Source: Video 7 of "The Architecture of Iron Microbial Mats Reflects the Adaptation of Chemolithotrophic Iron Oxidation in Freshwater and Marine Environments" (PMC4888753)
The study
The authors image intact iron mats from a freshwater site in Maine and from hydrothermal vents at Loihi Seamount, Hawaii. They also grow sheath-forming iron-oxidizing bacteria in microscope chambers, to learn how the mats are built. Sheaths are hollow tubes mineralized with iron oxyhydroxide.

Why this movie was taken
It belongs to the culture experiments on sheath formation. A sheath-rich freshwater mat sample from an iron seep in White Clay Creek, Delaware, was used to start an enrichment of Leptothrix-like organisms (Leptothrix ochracea in the text) in filtered environmental water. The chamber has opposing Fe(II) and oxygen gradients: FeS at one end, the other end open to air. Oxygen is higher on the left of the imaged area. In a similar figure image, the dark material on the right is called the inoculum. Single-panel time-lapse light microscopy; no stain or fluorescent marker is mentioned. 66 frames; the frame interval and total duration are not given. Scale bar 200 µm.

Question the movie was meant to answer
Do sheaths form in the chamber, and if so where, and how are they arranged relative to the gradients?

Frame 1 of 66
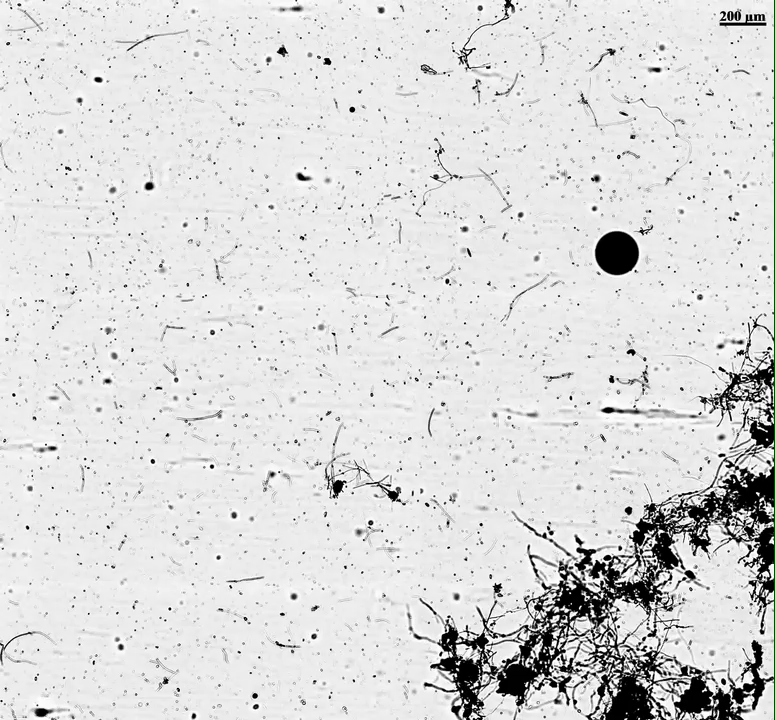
Leptothrix-like bacteria live as chains of cells that oxidize dissolved Fe(II) with oxygen, probably for energy, and genomes of *L. ochracea* suggest it uses organic carbon as well (PMC11412304). In work on *L. ochracea*, the cells secrete an organic tube that binds the resulting iron oxyhydroxide, and they keep moving out of the older part as they extend it. Over 90% of sheaths are therefore empty (PMC3060100), and a sheath's path records where the cells went. The process needs both substrates: too little oxygen leaves the cells without an electron acceptor, while too much lets Fe(II) oxidize chemically before they can use it. Here Fe(II) and oxygen diffuse from opposite ends of the chamber, so the experiment asks whether cells build new sheaths where the supplies overlap, and whether they orient them along the gradients.

At the start, the inoculum lies on the lower-oxygen side as a tangle of sheaths and dense clumps, opaque probably because of accumulated iron oxide. One faint thread already arcs from its edge, but there is no coherent array of sheaths yet. The water toward the oxygen source holds short, pale tubes, a few branched-looking clusters and many small particles, probably partly fragments shed from the mat. It also holds a perfectly round, opaque body about 190 µm across, probably a trapped gas bubble and so perhaps a small local source of oxygen. Living cells cannot be told from empty tubes at this scale, so only later extension will show which filaments are active.

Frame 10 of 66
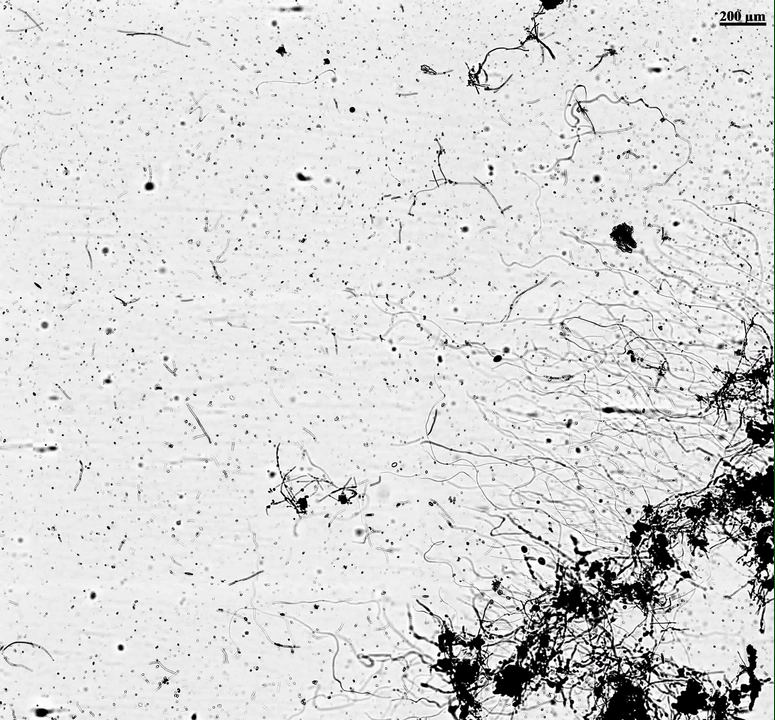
Living cells in the inoculum are now building sheaths toward the oxygen source. There is little lag: several pale threads are leaving the mat's edge by frames 2-4. Many more follow, and by frame 10 they form a wavy but roughly parallel array. Most reach less than about 1 mm beyond the mat, but the faintest leaders are already about 1.5 mm out and gain roughly 100-150 µm per frame. The few clear gaps inside the inoculum gain far fewer threads, so the cells are not simply filling free space. They are probably following oxygen upward while Fe(II) still reaches them from behind, though tips heading elsewhere might also simply stall.

The probable bubble shrinks steadily and by frame 6 has collapsed into a crumpled dark clump about 95 µm across, as expected if its gas dissolved and left coating material behind. Threads then grow past it rather than turning toward it, so it cannot account for the array's direction.

The threads extend at their far ends while the trails stay largely in place, as expected if cells lead and leave sheath behind. Some trails darken along their older stretches, probably as iron oxyhydroxide accumulates on the organic tube.

Not all the loose pieces were inert: a long thread near the upper fragments thickens and gains new loops, so some probably carry live cells.

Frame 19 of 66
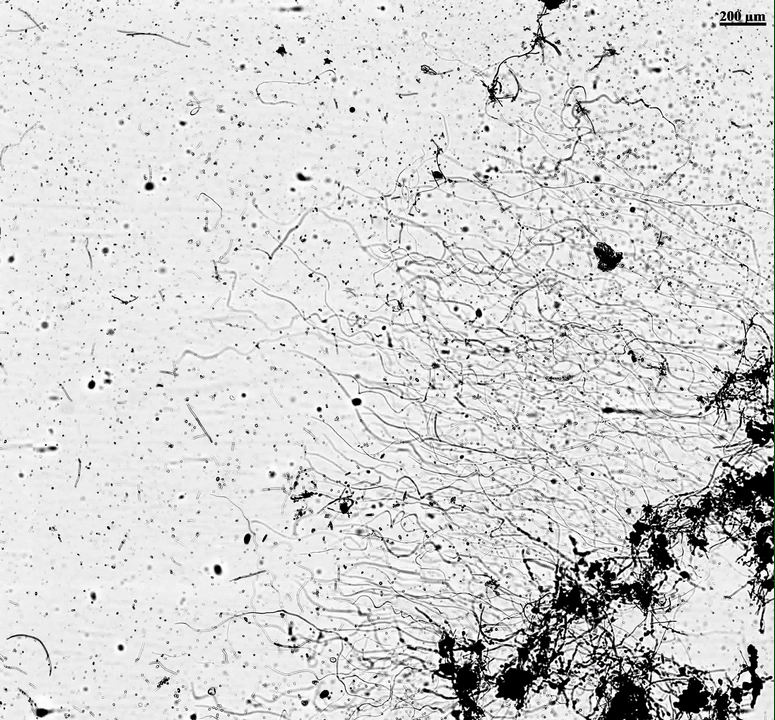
The cells are extending the array toward the oxygen source and filling it in, so a few pioneer threads have become a dense field of wavy, roughly parallel sheaths. The leaders and the bulk now behave differently. The longest leader, which had been gaining about 100 µm per frame, slows to roughly 10-20 µm per frame after frame 15, about 2 mm from the mat. The dense field behind does not slow: its edge gains roughly 150-250 µm along the middle between frames 15 and 19, and more on the lowest side. One leading thread at mid-front bends sideways, then hardly lengthens through frame 19 while its trail becomes more distinct. Mineral therefore probably keeps accumulating after a tip slows. The slowed leaders may be nearing their preferred oxygen level or running short of Fe(II), which the cells behind them also consume. Neighbouring tips curve the same way, suggesting a shared local cue. The inoculum's gaps stay mostly open.

Dark ovals about 40 µm long change position from frame to frame, probably swimming protists. They may be what breaks up a loose sheath cluster between frames 10 and 11 and shifts the crumpled clump, so displaced fragments alone are no sign of sheath growth.

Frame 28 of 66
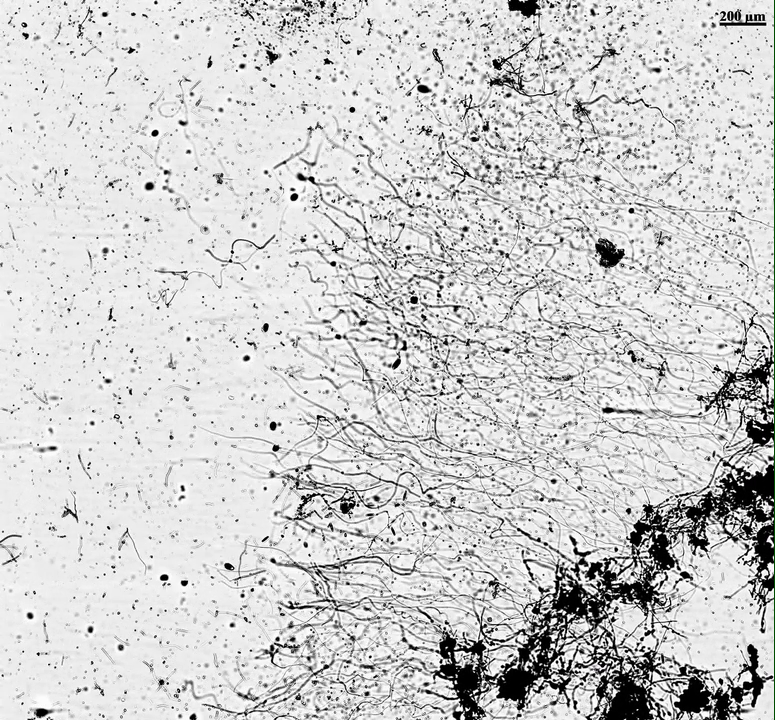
New leaders overtake the stalled pioneers, and then the front is disrupted. From frame 20 to 24 one fine thread crosses the bent pioneer and runs about 0.7 mm toward oxygen, roughly 130 µm per frame, ending about 0.3 mm beyond the earlier limit; a second leader below it also passes its older neighbour. The place where the first tips stopped was therefore not a barrier for every cell. Meanwhile followers fill in, most along the upper part, and the dense edge becomes blunter and lies roughly across the gradient.

Sheaths near the front become thicker and darker. Those beside the mat stay thin and pale although they are older, so mineral does not simply build up with age. It probably builds up faster where more oxygen meets Fe(II), though sheaths sticking together could thicken the strands, and in cultured *L. cholodnii* iron oxide formed without cells also settles on sheaths (PMC4929540).

Disruption begins between frames 24 and 25, when the second leader loses its outer part and a dense patch of particles appears abruptly beyond the upper front. It peaks in frames 27-28: the bent pioneer is displaced as a loose kinked strand, another long sheath vanishes, and edge strands are drawn together. Such abrupt rearrangement points to mechanical disturbance rather than growth, perhaps water movement or the probable protists moving along the edge. A few fine threads still project beyond it by frame 28, so some cells are probably still extending.

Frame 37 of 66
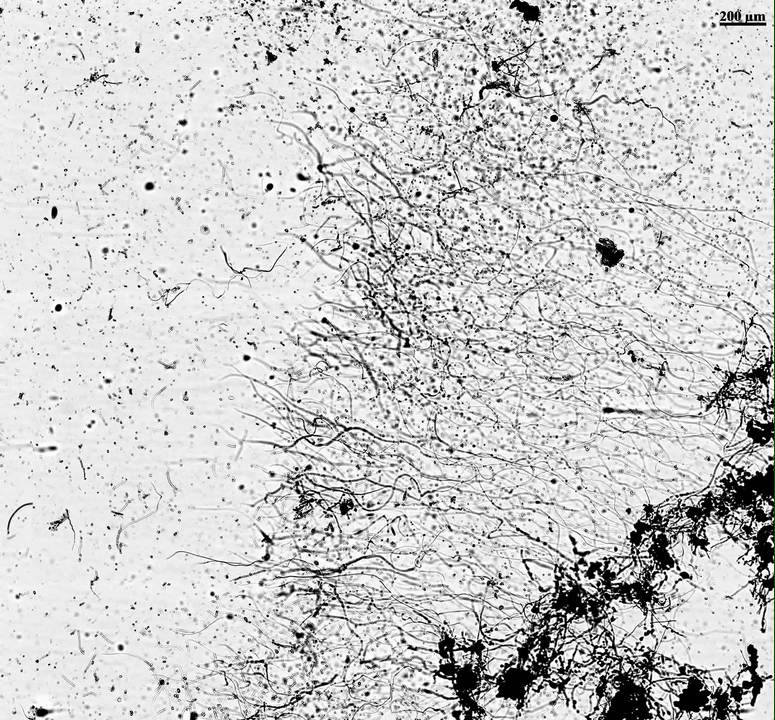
The front is damaged a second time, and the cells then rebuild it. Strands in the upper-middle front, already loosened, are drawn into dark tangles by frames 29-31. Between frames 30 and 31 the lower front collapses abruptly as well: free ends that had reached into open water are bundled into dark clumps, and its edge retreats by up to about 90 µm. The sheaths nearer the mat barely move, so the older array seems to act as an anchored scaffold while its free ends are easily displaced. This darkening is too abrupt to be mineral growth alone; bundling explains much of it. Probable protists lie against the lower strands in frame 30, just before the collapse, but no frame shows one pulling them.

From about frame 31, the tangles largely hold their shape while fine new threads pass beyond them toward oxygen. One lower thread that survived gains about 140 µm by frame 37 in small, steady steps, far slower than the early leaders if frames are evenly spaced, and has not stopped. Some cells therefore survived or followed behind the damage. Their return toward the former front suggests that the oxygen and Fe(II) supply still favours this zone, whether or not the first pioneers remain.

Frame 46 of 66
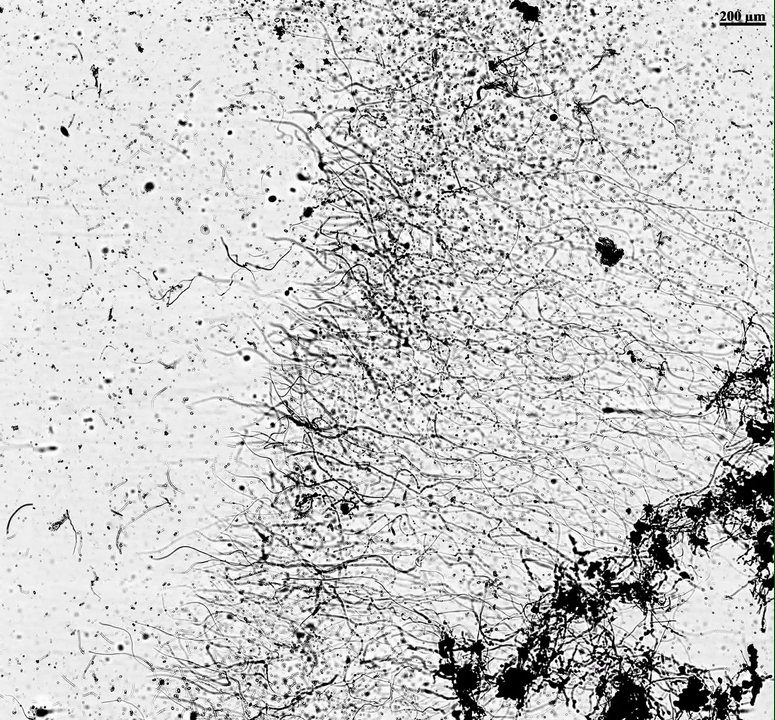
The cells are filling in the damaged front and, on its lower side, pushing it further toward oxygen. Through frame 45 the change is gradual: many fine threads enter the upper-middle gap and pass between the old tangles, which stay in place, so new growth builds over damaged sheath instead of clearing it. The lower thread gains only about 65 µm more, stalls by frame 43 and darkens. A paler neighbour beside it keeps extending and overtakes it by frame 45, while sheaths below advance as a dense group, the lowest by about 250 µm. So a stalled tip marks the limit of one cell chain rather than of the population, which weakens the idea of a front held at one fixed position. The zone where oxygen and Fe(II) overlap may itself be shifting as a denser population consumes oxygen, or the followers may simply still be on their way.

Between frames 45 and 46, middle-front strands abruptly collapse into a dark knot with splayed, kinked threads around it, while sheaths nearer the mat hardly move. This further local disturbance again looks mechanical. Probable protists remain nearby, but none is seen causing it.

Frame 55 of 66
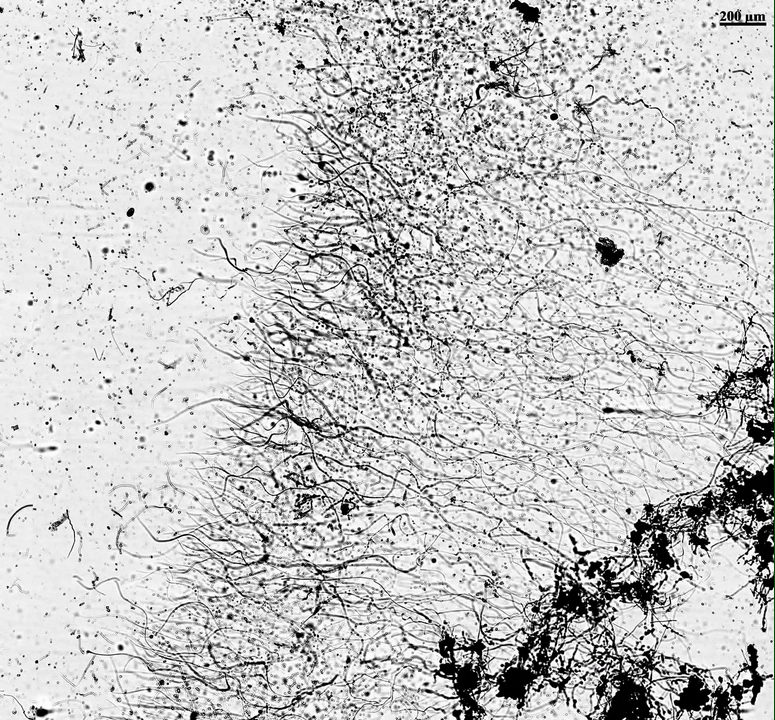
The cells now advance as a broad front, and growth outpaces the damage. Between the lower and upper-middle front, the array's edge moves toward oxygen in small steps, by about 100 µm in its upper-middle part and more than 200 µm at its lowest part, while sheaths behind the fine pale tips thicken and darken. The uppermost edge gains little. The dark knot stays put and new threads pass it. The array also reaches the dark fragments left ahead of it, and from frame 52 a pale thread emerges across the kinked strand there, so living cells are recolonizing water that the pioneers had lost.

This renewed advance further weakens the idea of a fixed limit: the usable zone is probably moving outward as the larger population consumes oxygen, though gradients were not measured. A leading mid-front thread bends sideways as it extends, so leaders may still be meeting a local limit.

A much larger oval body, about 130 µm long and probably a grazer or other swimmer, crosses the upper array in frames 52-53 without visibly collapsing it. Similar large bodies passed in frames 5 and 38. Passing swimmers therefore need not cause tangles, and what caused the earlier ones remains unresolved.

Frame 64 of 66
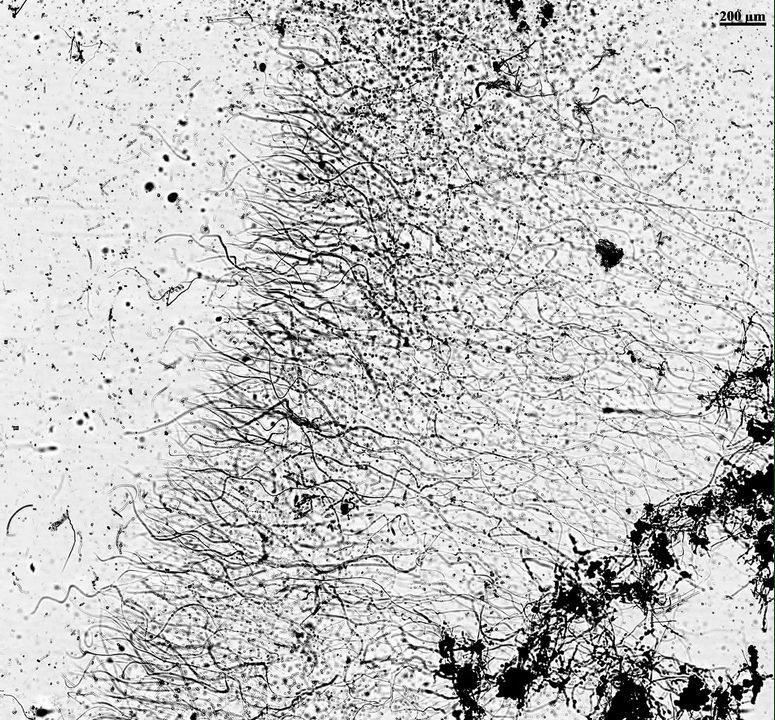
The cells keep driving the front toward oxygen, now along its whole length and without a new collapse. The largest gains come where earlier damage had held the array back: the middle and upper-middle edge moves about 200-300 µm, as fine tips emerge and followers fill in behind them. The uppermost edge, which had lagged, gains roughly 150-200 µm, while a winding lower thread runs about 200 µm ahead of its neighbours. The band of thick, dark sheaths widens outward, and its sheaths are now about twice as dark as those beside the mat, which have hardly changed since about frame 19. Mineral therefore seems to accumulate in a zone near the front and to stop behind it, probably because more oxygen meets Fe(II) there, although bundling also contributes.

The pale thread that had emerged across the kinked dark strand gains about another 170 µm, mostly by frame 61, then slows, darkens and begins to curve. The strand's own free end also grows a short pale tip. Living cells probably persisted in that displaced strand, or followers grew along it. A curving thread below it also stalls, so single leaders seem to reach a local limit while the population's limit moves outward, probably through shared oxygen consumption.

Probable protists swim close to the front throughout without tangling it, so their role in the earlier damage stays unproven.

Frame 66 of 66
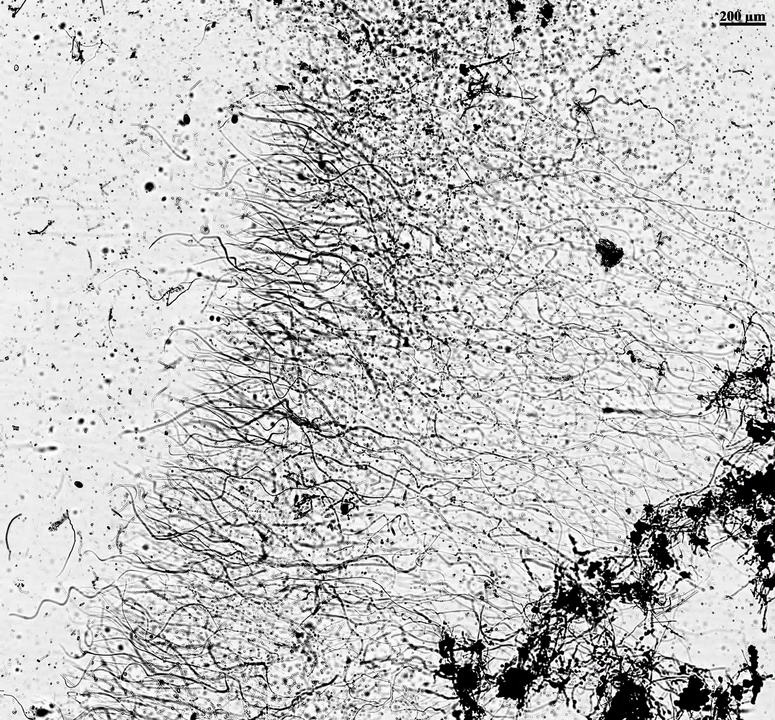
The cells are still extending the array when the movie ends, so the advance has not reached a visible limit. The winding lower leader gains about 100 µm in two frames, keeping its wavy course toward oxygen. The leader ahead of the upper front instead curls sideways at its tip, as expected if it is near a local limit. Most of the front gains little in so short a time.

Between frames 65 and 66, the topmost sheaths disappear from their places and a loose tangle behind them is rearranged, while the array just below holds its position. This third abrupt, local disturbance again looks mechanical, with no visible cause.

Overall, cells leaving the inoculum built wavy, roughly parallel sheaths up the oxygen gradient, with a front broadly across it. The heavier sheaths near that front suggest faster mineral build-up there. Their alignment suggests a shared chemical cue, though oxygen and Fe(II) sensing cannot be separated here.

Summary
Leptothrix-like cells probably gain energy by oxidizing Fe(II) with oxygen. As known from other work, they leave behind an organic tube that gathers iron oxyhydroxide, so each sheath records a cell chain's path. At frame 1 there was only the tangled inoculum, scattered fragments and a probable gas bubble, which collapsed by frame 6. Pale threads left the mat by frames 2-4, and the longest reached about 1.5 mm by frame 10 and about 2 mm by frame 19. The first leaders nearly stopped after frame 15 while the dense field behind kept advancing, and in frames 20-24 new leaders ran past them. Abrupt, probably mechanical disturbances displaced or bundled sheaths at the front in frames 24-28, at 30-31, 45-46 and 65-66, while sheaths nearer the mat held. New threads grew past the earlier tangles, and the front advanced broadly from frame 46 to the end. Sheaths near the front became about twice as dark as those beside the mat, which hardly changed after about frame 19. The frame interval is unknown, so rates can be given only per frame.

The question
Yes, sheaths form in the chamber. They start at the inoculum, extend into open water on its higher-oxygen side, and lie wavy but roughly parallel, with their tips forming a front broadly across the oxygen gradient. Frames 1, 10 and 19 show formation and direction; frames 37, 55 and 66 show the band of heavy sheaths near the front. The inoculum's gaps stay mostly open, so growth is directional. The movie clearly answers whether sheaths form and how they are arranged. It answers only partly how that relates to the gradients: neither was measured, they oppose each other, and no chamber with altered gradients is shown.

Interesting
1. Single leaders repeatedly stall or bend (around frames 15-19, 43 and 61) while other threads pass them and the whole front moves on. Shared oxygen consumption may move the usable zone outward, or each cell chain may have its own limit. The stalling and overtaking are clear; the cause is a guess. Oxygen and Fe(II) microelectrode profiles during growth, at different inoculum densities, would test it.

2. Younger sheaths near the front become heavier than older ones beside the mat, which stop darkening early. Mineral may build up faster with more oxygen, strands may bundle, or iron oxide formed without cells may settle on them, as it does on cultured *Leptothrix* sheaths (PMC4929540). The pattern is clear, the cause uncertain. Electron microscopy and iron mapping along single sheaths would separate these.

3. Small particles roughly triple within the array near the mat by frames 19-25 and later crowd behind the upper front, while water ahead gains far fewer. They could be other microbes sharing the low-oxygen zone, or iron oxide flocs held by the array. I am fairly sure of the accumulation, not of their identity. DNA staining, iron mapping and a killed-cell control would help.

